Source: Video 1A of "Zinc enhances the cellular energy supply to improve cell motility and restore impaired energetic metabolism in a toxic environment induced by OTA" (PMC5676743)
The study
The authors grow human embryonic kidney HEK293 cells with or without added zinc (50 µM ZnSO4) and with or without the toxin ochratoxin A (OTA, 25 µM), and compare cell movement, cell shape and energy metabolism.

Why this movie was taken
It is one of four videos (1A to 1D) recording live, unfixed, unlabelled cells with a digital holographic microscope (HoloMonitor M3, 20x lens, 633 nm laser). The four imaging groups are control, zinc, OTA, and OTA plus zinc; 1A is probably the untreated control, going by the order of the groups, but neither the caption nor the frames say so. Single panel, shown as a tilted 3D surface view. There is no fluorescent marker: colour and relief give height computed from the phase of the light, from blue (background, 0 µm) through dull and bright yellow to red (14.90 µm). The horizontal scale runs 0 to 137.5 µm. 25 frames; no clock is printed and the frame interval is not stated. Treatments lasted 24 h.

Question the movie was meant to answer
How do the cells move and change shape over time under this condition, for comparison with the other groups?

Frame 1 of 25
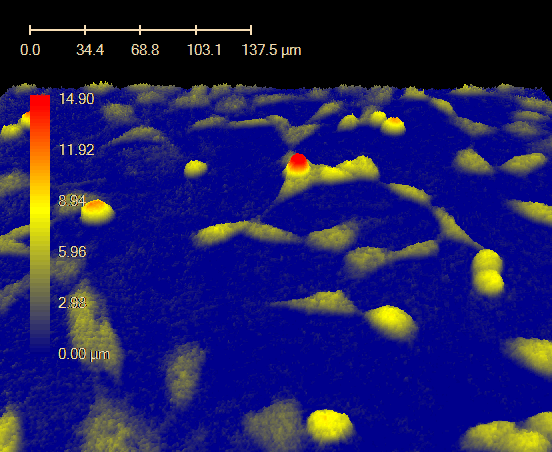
These are HEK293 cells, an adherent human kidney-derived line, growing sparsely enough that each has free substrate to move into. Such cells normally grip the surface through integrin adhesions, push out actin-driven protrusions and contract with actomyosin, so spreading makes a cell low and loss of adhesion or a tightening cortex makes it tall. The experiment asks how zinc and ochratoxin A, a kidney toxin linked in other work to oxidative stress and mitochondrial damage, alter that behaviour; this movie is probably the untreated reference.

Most cells are now attached and spread, only about 3–6 µm high, many of them spindle-shaped with tapering processes. Several join end to end through thin extensions into chains, including one running from the central cluster to a pair of rounded cells. That pair, two similar domes pressed together, could be daughters just after division, though one frame cannot prove it. Other cells stand rounded at roughly 8–12 µm, and one on the central cluster reaches the top of the scale, near 14.9 µm. Rounding fits mitosis, but also weak attachment or early death. Because height is computed from optical phase, denser contents could also make a cell read taller. Respreading or division would separate these possibilities.

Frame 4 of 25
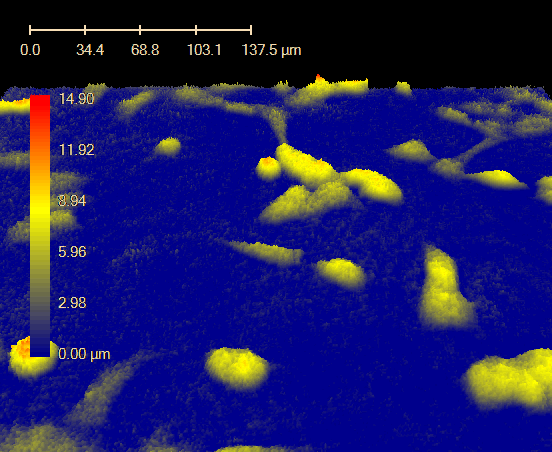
The cells around the centre are drawing together, turning an open network of thin, chained cells into a compact cluster. The long chain loses its link to the rounded pair, then shortens, and the low cells below it close up against the cluster. By now several of these cells have thickened to about 7–9 µm, while a thin extension still ties the cluster to cells behind it. Shortening with thickening fits actomyosin contraction as adhesions at the tips release, probably with cell–cell contacts holding the neighbours together; crawling toward each other would also contribute.

The tallest cell stays on the cluster until the last step, when a rounded body only about 9–10 µm high sits beside it. If it is the same cell, its earlier height probably included the neighbour beneath it, and it has come off without spreading.

The rounded pair gives way to a single dome, later joined to a lower cell in one elongated body. No two daughters spread apart, so my division reading is weaker, though the large changes between frames make identities uncertain.

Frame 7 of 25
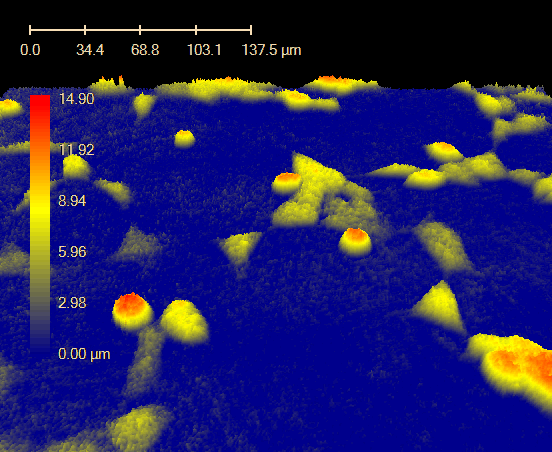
The cells keep switching between spreading and contracting, each on its own schedule, so the central compaction looks transient. The cluster flattens and by now opens into low lobes with gaps. On the way, a cell at its near corner stands up to about 13 µm behind another dome; one frame later a single dome and a low lobe remain, so one of them has probably flattened or merged. Beside the cluster, a spindle cell draws in its processes, becomes compact, then puts out three pointed corners: reversible shape change in an attached, motile cell, probably driven by shifting actin protrusion and actomyosin tension.

The elongated body across from the cluster first flattens to about 5 µm, then parts into two separate cells, one of which thickens into a triangle. A dome and a tapered cell had come together to make that body, so two neighbours breaking contact is the simplest reading and division gains no support.

Several round cells stay unspread, including the one beside the cluster and another that shifts tens of micrometres to meet a spindle and a thick cell. Travelling while round suggests weak adhesion, with rolling or pulling by neighbours possible. At the near edge, a low group abruptly thickens to about 11–12 µm, through contraction or cells piling up.

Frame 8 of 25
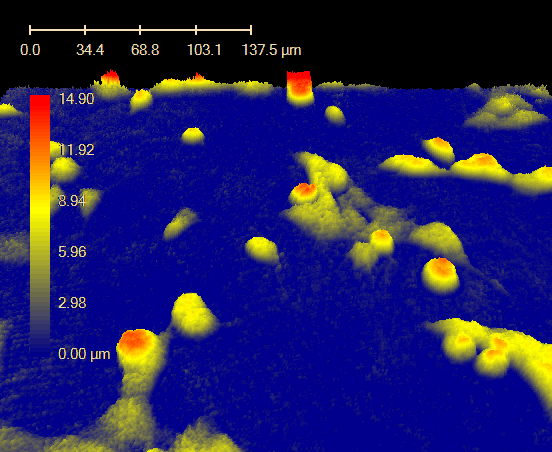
Contraction begins to outweigh spreading, although neighbours still do opposite things: material standing above about 8.5 µm now makes up roughly 18% of the cell-covered area, against 3–7% in the first six frames. The three-cornered cell beside the cluster pulls in its points and becomes a compact oval. The triangular cell across from it is apparently now a dome about 11–12 µm high, while its flatter partner stays spread. Local adhesion release with cortical tightening would explain this; as the two probably met as neighbours, it need not follow a division.

The low edge of the cluster meanwhile extends thin material that now reaches that flatter partner, probably by actin-driven spreading, remaking a contact between neighbours. The unspread cell beside the cluster remains round.

At the near edge, the thick mass resolves into two round cells against an elongated one, favouring crowding or piling over contraction alone. At the far edge, a round cell now reaches the top of the scale where lower, elongated cells lay. Mitotic rounding or detachment could produce this; its next shape should help decide.

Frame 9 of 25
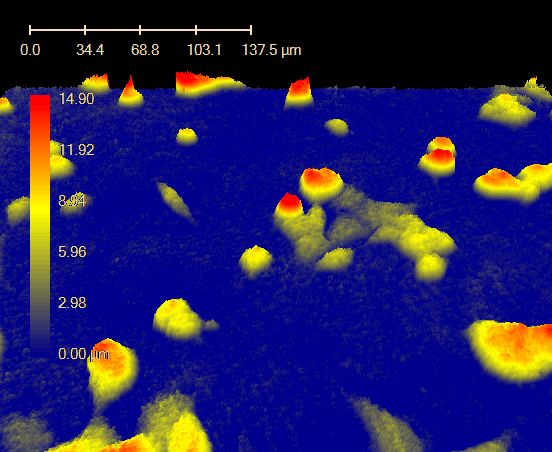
Contraction now dominates across the field, while the low side of the central cluster keeps spreading. About 31% of the cell-covered area stands above 8.5 µm, up from roughly 18% a frame earlier, and cells near and far thicken together, so a shared cue such as a change in temperature or medium is possible, though nothing here reports one. The cluster's upper lobe rounds up from a low, tapering shape to a dome about 13–14 µm high, and the unspread cell beside it reaches the top of the scale. Behind them, two cells that were apart, one of them a spindle linked to thicker neighbours, apparently become two tall bodies one behind the other, and the chain is broken. In the foreground, a cell shortens its broad trailing stalk to a thin tether. All this fits tip adhesions releasing under actomyosin tension.

The thin extension and flatter cell now form one continuous low sheet, strengthening the remade-contact reading. The dome apparently lowers to about 8 µm and joins it, so its rounding was probably reversible rather than death, if identity holds.

At the near edge, the two round cells are no longer distinct within a mound about 11–13 µm high, consistent with crowding and compaction. The tall far-edge cell has neither divided nor respread, leaving its cause open.

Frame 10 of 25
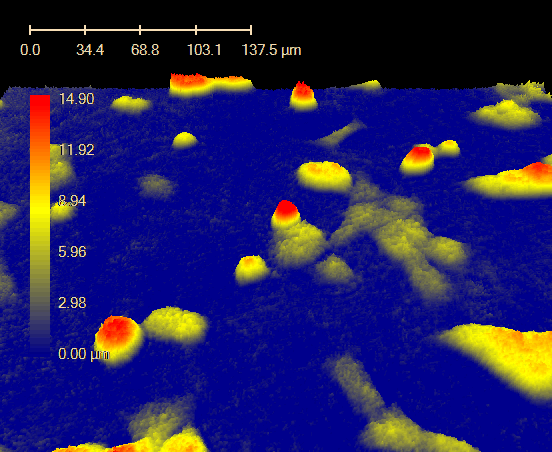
The shared contraction eases and spreading begins to return, with the area above 8.5 µm falling from about 31% to 25%. The cluster's upper dome widens into an oval about 9–10 µm high. Its two shallow peaks could mean two adjoining cells or an early division, but no cleft separates them. The low sheet also thins from roughly 7 to 5 µm, and the round cell at its end appears to flatten into a blunt extension. Behind the cluster, a compact cell seems to become a low spindle with a broad end and a narrow tail, a form typical of a crawling cell. Actin protrusion with new adhesions, as cortical tension falls, would explain these changes and makes the earlier rounding look reversible.

In the foreground, the tethered cell does the opposite: it loses its tail, rounds to about 14 µm and lies against a neighbour, supporting tail release under tension. The two stacked cells behind the cluster move apart but keep a thin link; since they were apparently separate cells before they rounded, this is more likely a neighbour contact than a bridge left by division. The unspread cell beside the cluster and the far-edge cell remain tall.

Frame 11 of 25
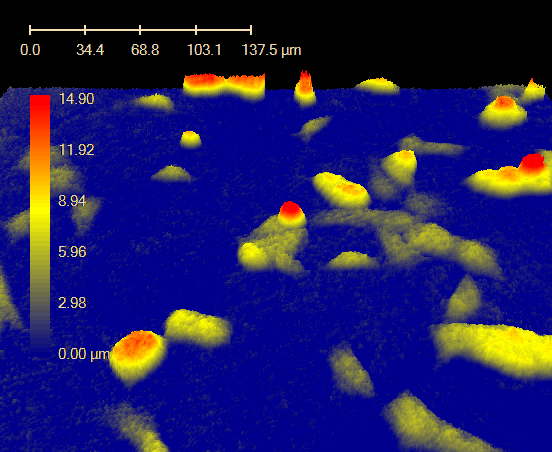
Spreading continues through the middle of the field, and even cells that had rounded strongly are re-adhering. Behind the cluster, the taller cell of the linked pair apparently drops from near the top of the scale to about 9–10 µm and tapers toward the substrate, while a low, thin spindle replaces its small partner. New adhesions and actin protrusion as the cortex relaxes would explain both. They respread together as daughters would, but two neighbours that rounded at the same time and then parted fits their earlier separation better.

The oval cell body lengthens, and a shallow notch now separates its two peaks. This favours two adjoining cells or an early division, without deciding between them.

The low cell under the unspread tall one sends processes outward and reaches a nearby round cell, while the neighbouring sheet thins into strands around open gaps. Cells are thus making and stretching contacts at once. In the foreground, a two-cell chain separates into individual spindles. The unspread cell and the far-edge cell remain tall, so their cause stays open.

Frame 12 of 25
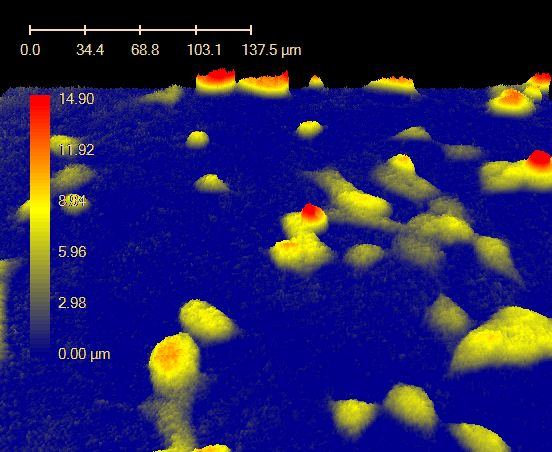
The central cells now change shape in opposite ways. The two-peaked oval sends a broad, low, tapering process away from the cluster, its crest falls from about 9–10 to 8–9 µm, and the notch disappears. No cleft deepened, so early division is less likely; one adherent cell elongating, or one of two neighbours flattening, fits better. The taller cell behind it also spreads a wider skirt, supporting its re-adhesion.

Beneath the unspread cell, the low neighbour draws in its processes and gathers with the round cell into a mass about 7–10 µm high, probably by actomyosin contraction across a retained contact. The unspread cell still reads near 14.9 µm despite this reshaping, so it seems weakly attached and passively carried.

Two foreground spindles are apparently now compact and pointed, and a low process reaches the thick cell of the nearby pair. Many cells shift the same way, so drift may exaggerate migration.

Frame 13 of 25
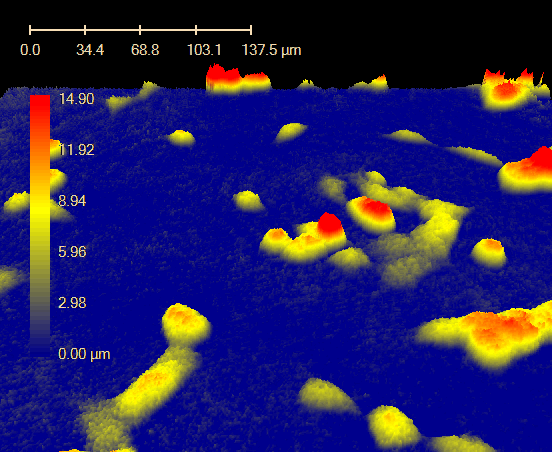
A second round of contraction sweeps through the field, as abruptly as the first: material above 8.5 µm jumps from about 12% to 30% of the cell-covered area, among near and far cells alike. The change comes in one frame while a small, isolated round cell in the distance gains only about 1.5 µm, so a general error in the height scale is unlikely; a shared cue or coupling between neighbours is possible. The cell that had just stretched out from the cluster appears to reverse fully: it loses its tapering process and its link to the low sheet, and stands alone as a smooth oval that reaches the top of the scale, up from 8–9 µm. Loss of adhesions with a stiffening actomyosin cortex would do this, and in other cells partial de-adhesion is enough to trigger it outside mitosis [PMC10165398]. Mitotic entry remains possible; a cleft followed by two respreading daughters would support it.

The tapered cell beyond the sheet rounds to about 11 µm and separates, and the side mass thickens to about 12–13 µm. Some cells resist: the one behind the oval flattens into a low chain joined to the sheet, and the foreground rounded cell respreads into a long rod touching its neighbour end to end. The unspread cell beside the cluster stays tall.

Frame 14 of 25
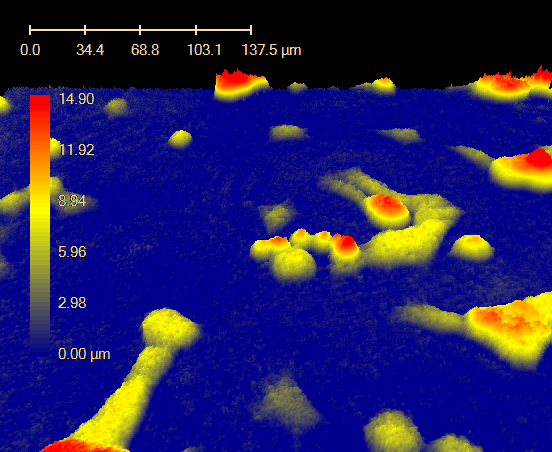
The group around the long-unspread cell breaks up into an arc of small round bodies, several about half as wide as the smooth dome beside them. Apoptotic blebbing or fragmentation would produce such beads, and this is the strongest hint of death so far, but small cells separating from a pile would look similar. The tallest body still reaches about 14.9 µm with a narrower cap; persistent or dispersing beads would favour death, respreading would argue against it.

The neighbouring sheet closes its gaps and thickens from about 4–5 to 7–8 µm, probably through actomyosin contraction across its contacts. The tall oval keeps its shape, lowers slightly to about 12–13 µm and shows no cleft, so mitosis stays open.

Other cells spread: the separated round cell broadens and lowers to about 9–10 µm, a lone cell near the cluster and a foreground spindle apparently flatten to about 4 µm, and the near-edge mound extends a thinner, longer process.

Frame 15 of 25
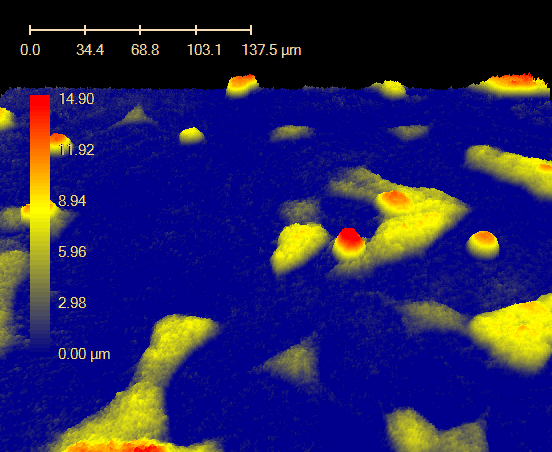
Spreading and re-adhesion regain the upper hand, the area above 8.5 µm falling from about 28% to 15%, and the strongest hint of death weakens. The arc of beads beside the long-unspread cell is gone; in its place lies one smooth, tapered cell about 8–9 µm high, with no obvious fragments. Blebs drawn back as the actin cortex re-formed would explain this, since blebbing also occurs in living cells; small bodies merging into a neighbour's outline or floating away remain possible. The unspread cell itself now stands as a distinct dome, still at the top of the scale.

The tall oval sinks to about 12 µm and its flank merges with the adjoining sheet. With no cleft or daughters visible, transient contraction now seems likelier than mitosis. Beyond it, a thick group with a 14.9 µm peak is replaced by a long body mostly 6–8 µm high, consistent with cells spreading or separating, and the flat foreground cell extends pointed corners.

The separated cell does the opposite, narrowing into a steep dome about 11 µm high, so its spreading did not last.

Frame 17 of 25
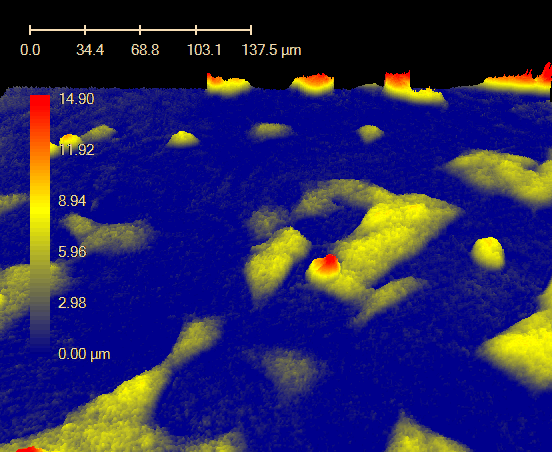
The second round of contraction is now over across the field: only about 3% of the cell-covered area stands above 8.5 µm, against 15% two frames ago, while covered area itself has grown from about 17% to 19% as cells spread. The cluster completes its re-adhesion with it. The oval that reached the top of the scale four frames ago loses its last raised crest and merges into a continuous sheet about 7–8 µm high. No daughters appeared along the way, so transient contraction now explains its rounding better than mitosis. A formerly tall cell across the open area is likewise replaced by a low spindle, as expected if cortical tension falls and new adhesions form.

Contraction can reverse even faster: the flat foreground cell apparently rounds to about 8–9 µm, then spreads again to about 3–4 µm within two frames. The separated dome briefly becomes two small, similar bodies, then reads as one cell about 9 µm high. Blebbing or a failed cleavage would do this, but so would two daughters lining up one behind the other in this tilted view, so division stays possible.

The long-unspread cell changes at last, into a lopsided body about 9–12 µm high with a narrow 14.9 µm peak. It may be starting to spread or bleb, or lying against its neighbour.

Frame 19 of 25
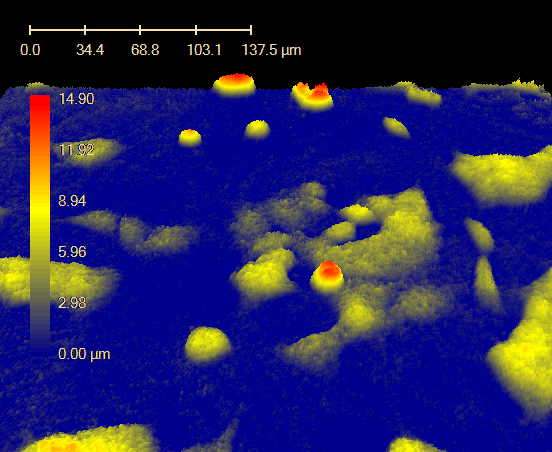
Division now best explains the isolated dome beyond the cluster. It becomes two stacked bodies of similar size, each lower than the parent, then two separate spindles about 5–7 µm high that meet end to end, as daughters do when they re-adhere and spread after cytokinesis. The single outline at frame 17 therefore probably hid two cells aligned in this view, rather than a failed cleavage.

A second division is possible within the cluster: a cell rounds to about 10–11 µm on the sheet, then two smaller bodies lie beside a newly opened gap. It rises close to where the earlier oval sank into the sheet; if it is the same cell, that cell flattened only briefly before rounding again, and its first rounding may not have been unrelated to division. Contraction and separation of neighbours would look similar. The sheet around them thins to about 5–7 µm, probably by spreading.

In the foreground, the chained spindle's link narrows to a tether, breaks, and the cell rounds to about 8 µm, again fitting release under actomyosin tension. The flat cell nearby contracts, then reaches the cluster's low edge. The long-unspread cell returns to a smooth dome, so its lopsided shape was not the start of spreading.

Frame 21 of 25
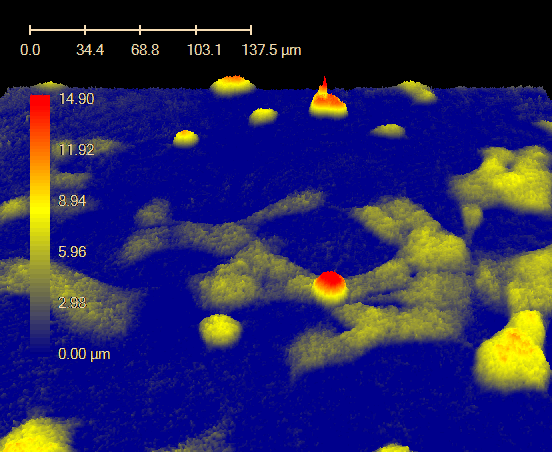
Spreading dominates again, and the central cells open from a compact sheet into a thin, branched network. The sheet splits into lobes and strands about 5–7 µm high around widening gaps, while its other side joins the low chain nearby. Actin-driven protrusion with retained cell–cell contacts would explain cells thinning while staying linked. The two small bodies beside the earlier gap are no longer distinguishable, so a second division remains unproven.

The probable daughters of the isolated dome part: one shortens, then trails a tail beside the thick distant group, and the other becomes triangular, then flattens between the network and the thick mass at the side. Independent migration after re-adhesion fits, adding mild support for division.

That mass contracts into a necked body about 9–11 µm high as cells behind it thin. The foreground round cell briefly lowers and grows a corner, then rounds again. The long-unspread cell stays a dome, its 14.9 µm cap broader, even with neighbours spreading against it, so contact alone does not make it spread.

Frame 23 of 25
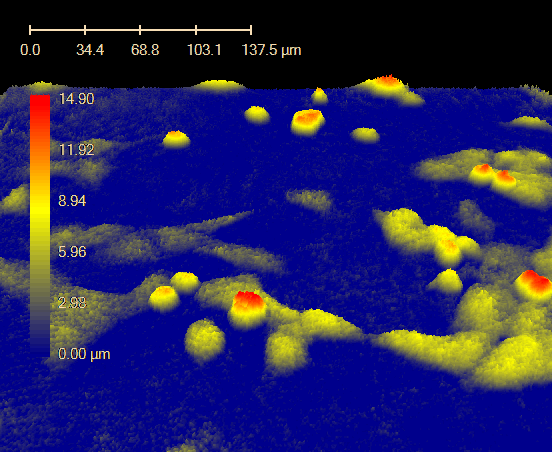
The network breaks as its cells contract, and several spots now hold pairs of small, matched bodies, as expected just after cytokinesis. Beside the long-unspread cell, a thickened cell about 8–9 µm high gives way to two equal domes. Across the gap, a cell rounds to about 11–12 µm, then becomes adjoining lobes. Two bodies about 12–13 µm high also appear on the distant low group, and a tall, two-peaked cell rises beside the side mass. These are probable or possible divisions: blebbing and neighbours rounding together could look similar, and for the pair on the distant group no rounded parent was caught. Daughters respreading would decide.

The side mass meanwhile relaxes from about 9–11 to 7–8 µm, and foreground cells keep only a thin tether between them, so contraction is again local. The long-unspread cell stays near 14.9 µm but shifts tens of micrometres toward the foreground round cell, which moves little; probably its contracting neighbours drag it, supporting weak attachment.

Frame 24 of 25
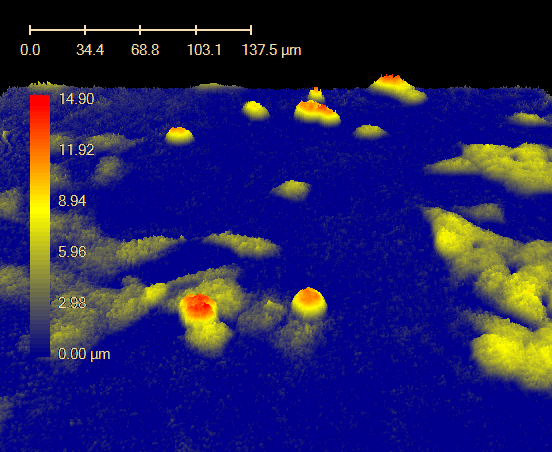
The paired cells now re-adhere, which strengthens the division reading. Where two equal domes stood beside the long-unspread cell, there is low, elongated cytoplasm joined to neighbours, with one remnant still about 8 µm high; daughters flattening as cortical tension falls would look like this. The matched peaks on the distant group also sink into a sheet about 6–8 µm high, and the lobed cells across the gap merge into a broad, tapering mass. Without separate daughter outlines, reversible rounding remains possible.

The network's bridge to the side mass is lost. Its central cells are replaced by films about 3–4 µm high and one smooth dome about 11–12 µm high, probably a cell that contracted or entered mitosis as others spread or moved away. A distant tall cell lengthens into two unequal lobes, another possible division.

The long-unspread cell moves on and now touches the foreground cell, still unspread near 14 µm, so weak attachment remains the best explanation. Despite its failure to spread, its neighbours stay highly dynamic.

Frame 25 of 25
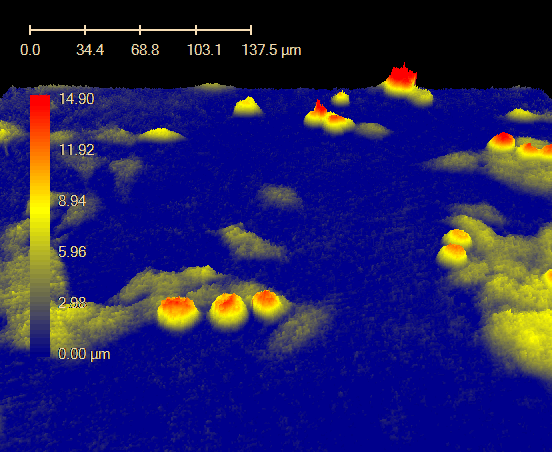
Rounding returns in scattered places while most cells stay low: the area above 8.5 µm rises from about 5% to 12%, well short of the roughly 30% reached at frames 9 and 13. In front of the spread cluster stand three separate domes about 12–13 µm high, where there were two tall cells and a thicker, lower one. The foreground cell probably tightened its cortex and parted from the long-unspread cell while the nearby dome moved in; division of one dome is the alternative, because identities cannot be followed across this jump.

On the side mass, a lobe about 8 µm high gives way to two small, matched domes of 10–11 µm, a good candidate for fresh daughters, though no later frame can show them respreading. The distant tall cell that had lengthened into two lobes now shows two domes with a notch between them, strengthening that division reading. The distant low group also regains tall bodies, some near 14.9 µm, so its earlier sinking was not lasting.

A small, isolated distant cell that had looked compact or round in almost every frame finally appears to flatten, from about 11 to 8–9 µm, and broadens into a low, tapered body as it re-adheres. Staying round for most of the recording therefore need not mean death.

Overall, these cells spread, contract and exchange contacts, partly in shared waves, with probable divisions and no clear death.

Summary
HEK293 cells hold the substrate through adhesions, spread by actin protrusion and round when cortical tension exceeds grip; in other cells partial de-adhesion triggers actomyosin-driven rounding outside mitosis [PMC10165398]. The movie shows only shape and phase-derived height, cut off at 14.9 µm. Times are frame numbers because no interval is given.

At frames 1–6 most cells are low, about 3–6 µm high, first as chained spindles, then around a compact central cluster; only 3–7% of the cell-covered area stands above 8.5 µm. Rounding then rises in near and far cells alike to about 31% at frame 9, eases to 12% at frame 12, returns to 30% at frame 13 and is gone by frame 17 (3%). Individual neighbours still do opposite things. A central cell rounds at frame 13 and rejoins the sheet by frame 17. An isolated dome probably divides between frames 15 and 19, leaving two spindles. Covered area grows from about 12–14% at the start to 22% at frames 20–22, as a sheet opens into strands, then falls to 16%. Matched pairs appear at frames 23–25, with rounding back at 12%.

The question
Largely answered for shape, less so for movement. The cells alternate between spindles, sheets and domes, breaking and remaking contacts, with two reversible rises in rounding (frames 7–11 and 13–15) and wide spreading by frames 16–22. Frames 15–19 support a division; no death is clear, although beads at frame 14 briefly suggested it. Speed and persistence cannot be measured: the interval is unknown, jumps obscure identities and common drift inflates movement.

Comparison helps. The companion videos 1C and 1D begin equally low, but by frames 22–25 about 49% and 34% of their cell area stands above 8.5 µm, mostly as lasting domes and thick masses, against 8% here. Video 1B, like this one, ends low. Recovery here therefore fits an OTA-free group, but none of the files names its treatment, and each shows one field, so the control status stays probable and an effect of zinc or OTA is not proved.

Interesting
1. Rounding rises in two waves, about frames 9 and 13, and video 1B's frame-to-frame changes rise and fall with them (rank correlation about 0.5). A shared disturbance such as temperature or medium could contract cells transiently, or drifting field content could mimic this. Confidence is high for the waves here, low for a shared cause. Test with logged stage temperature, several fields recorded together and mild ROCK inhibition.

2. One tall cell apparently stays unspread to frame 24, though neighbours touch and shift it. A smaller, isolated cell also stays compact or round in almost every frame, yet appears to flatten at frame 25. Long rounding may thus be weak adhesion rather than death; mitotic arrest or slow dying remains possible for the tall cell. Confidence is moderate for the shapes, low for the cause. Test with continuous tracking, DNA and viability dyes, and paxillin staining.

3. Matched pairs become frequent late (frames 23–25), and the cell that rounded at frame 13 may be the one that rounds again and splits at frames 18–19. These could be divisions, some after a false start, or chance pairing of rounded neighbours. Confidence is low to moderate; the last pair is never seen respreading. Test with histone or FUCCI reporters, shorter intervals and a longer recording.

